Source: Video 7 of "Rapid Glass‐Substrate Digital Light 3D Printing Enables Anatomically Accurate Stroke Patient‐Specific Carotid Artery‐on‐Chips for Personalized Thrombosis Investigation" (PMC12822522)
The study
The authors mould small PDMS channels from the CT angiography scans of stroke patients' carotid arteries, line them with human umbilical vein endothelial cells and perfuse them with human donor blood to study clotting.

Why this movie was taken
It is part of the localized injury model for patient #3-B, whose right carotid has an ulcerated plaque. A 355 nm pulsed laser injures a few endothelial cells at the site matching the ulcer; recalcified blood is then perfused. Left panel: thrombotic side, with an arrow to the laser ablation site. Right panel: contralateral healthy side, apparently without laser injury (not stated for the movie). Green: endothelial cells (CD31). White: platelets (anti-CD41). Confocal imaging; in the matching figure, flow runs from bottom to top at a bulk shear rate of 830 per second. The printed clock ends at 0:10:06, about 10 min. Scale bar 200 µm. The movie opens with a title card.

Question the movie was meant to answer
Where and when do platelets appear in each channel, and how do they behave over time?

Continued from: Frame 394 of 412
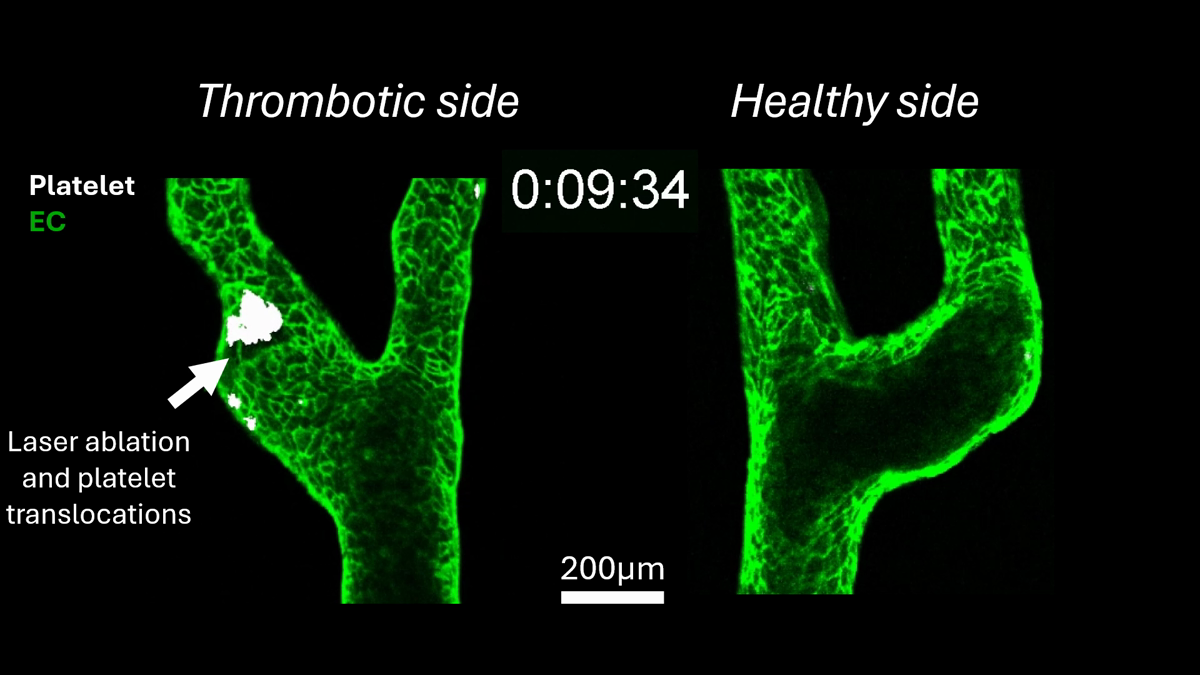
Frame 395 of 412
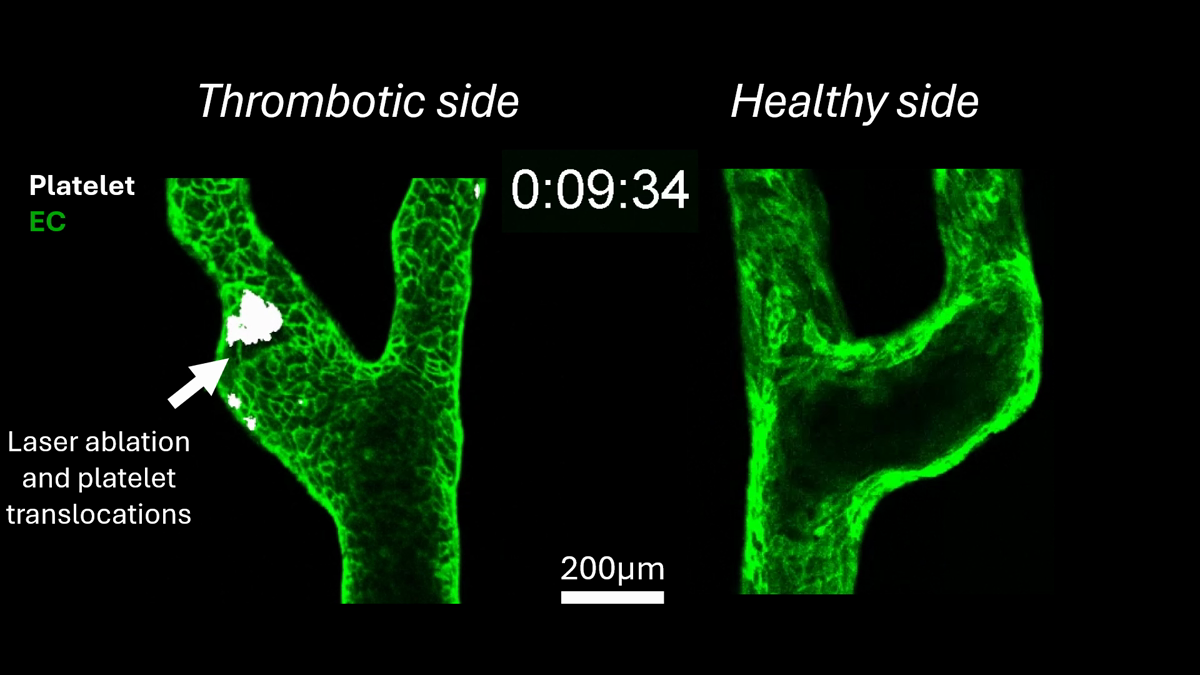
The thrombus and the thrombotic-side lining have not changed. The mass at the injury, the two outer-wall deposits and the one in the opposite branch all keep their outlines, and the clock still reads 9:34.

The healthy-side panel has returned to its own clock-zero image: sharp, mostly polygonal CD31 contacts give way to the blurred, streakier ones of the opening view, and both faint platelet spots vanish. Endothelial cells did not remodel and platelets did not detach; the recording of that channel has simply ended at 9:34 and shows its first view again. The healthy side therefore no longer matches the printed time.

The comparison is still useful. The lining that looks streaky at the start had become a mosaic of sharper contacts by 9:34, and the thrombotic lining gained detail over the same period. This gradual change is probably focus or image quality, so the elongated cells of the opening view need not reflect wall curvature or flow. The evidence for restrained adhesion on the healthy side rests on the views up to 9:34.

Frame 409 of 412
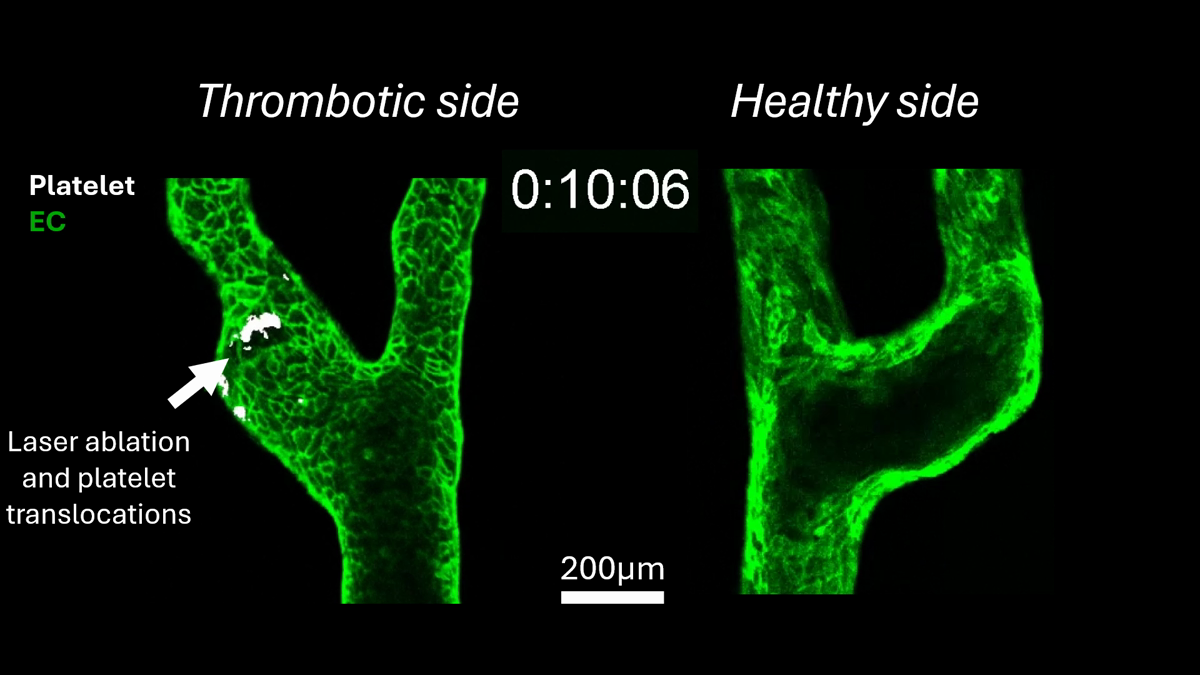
The thrombus breaks under flow, so cohesion and anchorage were weaker than its steady growth suggested. Between 9:40 and 9:53 it slides and stretches toward the branch, baring more of the gap. By 10:00 nearly 60% of its area is gone, uncovering CD31-positive cells, while a smaller arc stays at the injury. The loss is selective: cover over neighbouring endothelium falls by nearly four fifths, whereas cover over the gap hardly changes in that step. Platelets on the exposed patch evidently outlast those piled over neighbouring cells, where adhesion was probably weaker. Growth into the lumen probably raised drag until bonds failed; any fibrin did not prevent this. The shed piece would be an embolus, but its departure falls between views.

The two outer-wall deposits creep about 30 to 40 µm toward the branch over 32 s, the upper one stretching, while the lining beneath stays still. This progressive shift, several times faster than before 9:34, is the clearest translocation so far, and it supports bottom-to-top flow. Because these deposits speed up as the main mass slides, and the opposite-branch deposit also disappears by 10:00, a rise in flow may have acted on all of them; flow is not reported here. The small deposit inside the bulb does not move.

The healthy-side panel is a frozen repeat of its first view, so it says nothing about this half minute.

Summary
The endothelium normally keeps flowing platelets quiescent and covers the adhesive wall; here, killing a few cells removes that protection locally. At clock zero neither channel held visible platelets. By 0:07 a CD31-free gap about 80 µm wide had opened in the thrombotic-side bulb, and platelets were arresting 35–40 µm to its branch side. Until about 6:50 platelets attached and detached in cycles: the gap's rim was bare from 4:21 to 4:34, held a row by 5:00, and was nearly bare again at 6:12. Two small deposits, one on the branch side and one upstream in the bulb, kept their positions with brief dropouts. The wall therefore stayed adhesive while cohesion between platelets was weak, probably because von Willebrand factor captured them without enough integrin activation.

From 6:51 capture outpaced loss, and by 8:41 platelets formed a mass about 110 µm across, perhaps because thrombin, ADP or thromboxane had built up. From about 9:21 the mass shifted toward the branch, and by 10:00 it had lost nearly 60% of its area, leaving an arc at the injury. Healthy-side endothelium gathered only faint spots up to 9:34.

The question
The movie answers it partly. On the thrombotic side, where and when are clear: platelets are beside the injury in the first view that shows it (frames 127–167), turn over there (167–318), grow into a thrombus (318–394) and partly break away (394–409). The delay from ablation is unknown, because the pulse itself is not shown. Platelets also adhere in the upstream bulb from the start, along the outer wall from 7:23, and in the opposite branch from about 9:01. Translocation is best supported by the outer-wall deposits, which creep 30–40 µm after 9:34 over a stationary lining, and by the sliding of the main mass. Early shifts at the rim are interrupted by empty views, so recapture is as likely; single platelets cannot be tracked. The healthy side shows platelets in scattered single views, clearest at 4:40, and small lasting spots from about 9:08. At frame 395 its panel returns to its clock-zero image, so it has no data after 9:34. One channel per side, with different geometry, cannot isolate the effect of injury.

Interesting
First, early platelets favoured the branch side of the gap, including cells that still showed CD31, and left most of the exposed patch empty. Damaged cells may present von Willebrand factor, or local flow may favour capture there. The pattern is clear, the cause uncertain. Staining for von Willebrand factor, blocking its A1 domain and mapping local shear would help separate these.

Second, growth became sustained only after nearly 7 min, and new deposits appeared away from the wound soon afterwards. In the same study's Video 6, with no laser injury stated, fibrin and platelets appear together after about 7.5 min at 10 mM recalcification, with no comparable burst at 2 mM. The switch may therefore reflect thrombin building up in the blood as much as the wound. I am moderately confident in the switch, but it is a single run without labelled fibrin, and the calcium dose here is not given. An unablated control with the same blood, a thrombin sensor, and hirudin or P2Y12 blockade would test it.

Third, when the thrombus broke, cover over neighbouring endothelium fell by nearly four fifths while cover over the gap hardly changed, as if anchorage on the exposed patch were stronger. The loss is clear; the mechanism is a guess. The outer-wall deposits sped up and the opposite-branch deposit vanished at about the same time, so a flow disturbance is possible. Faster volumetric imaging with recorded flow, with and without integrin or fibrin inhibitors, would test this.

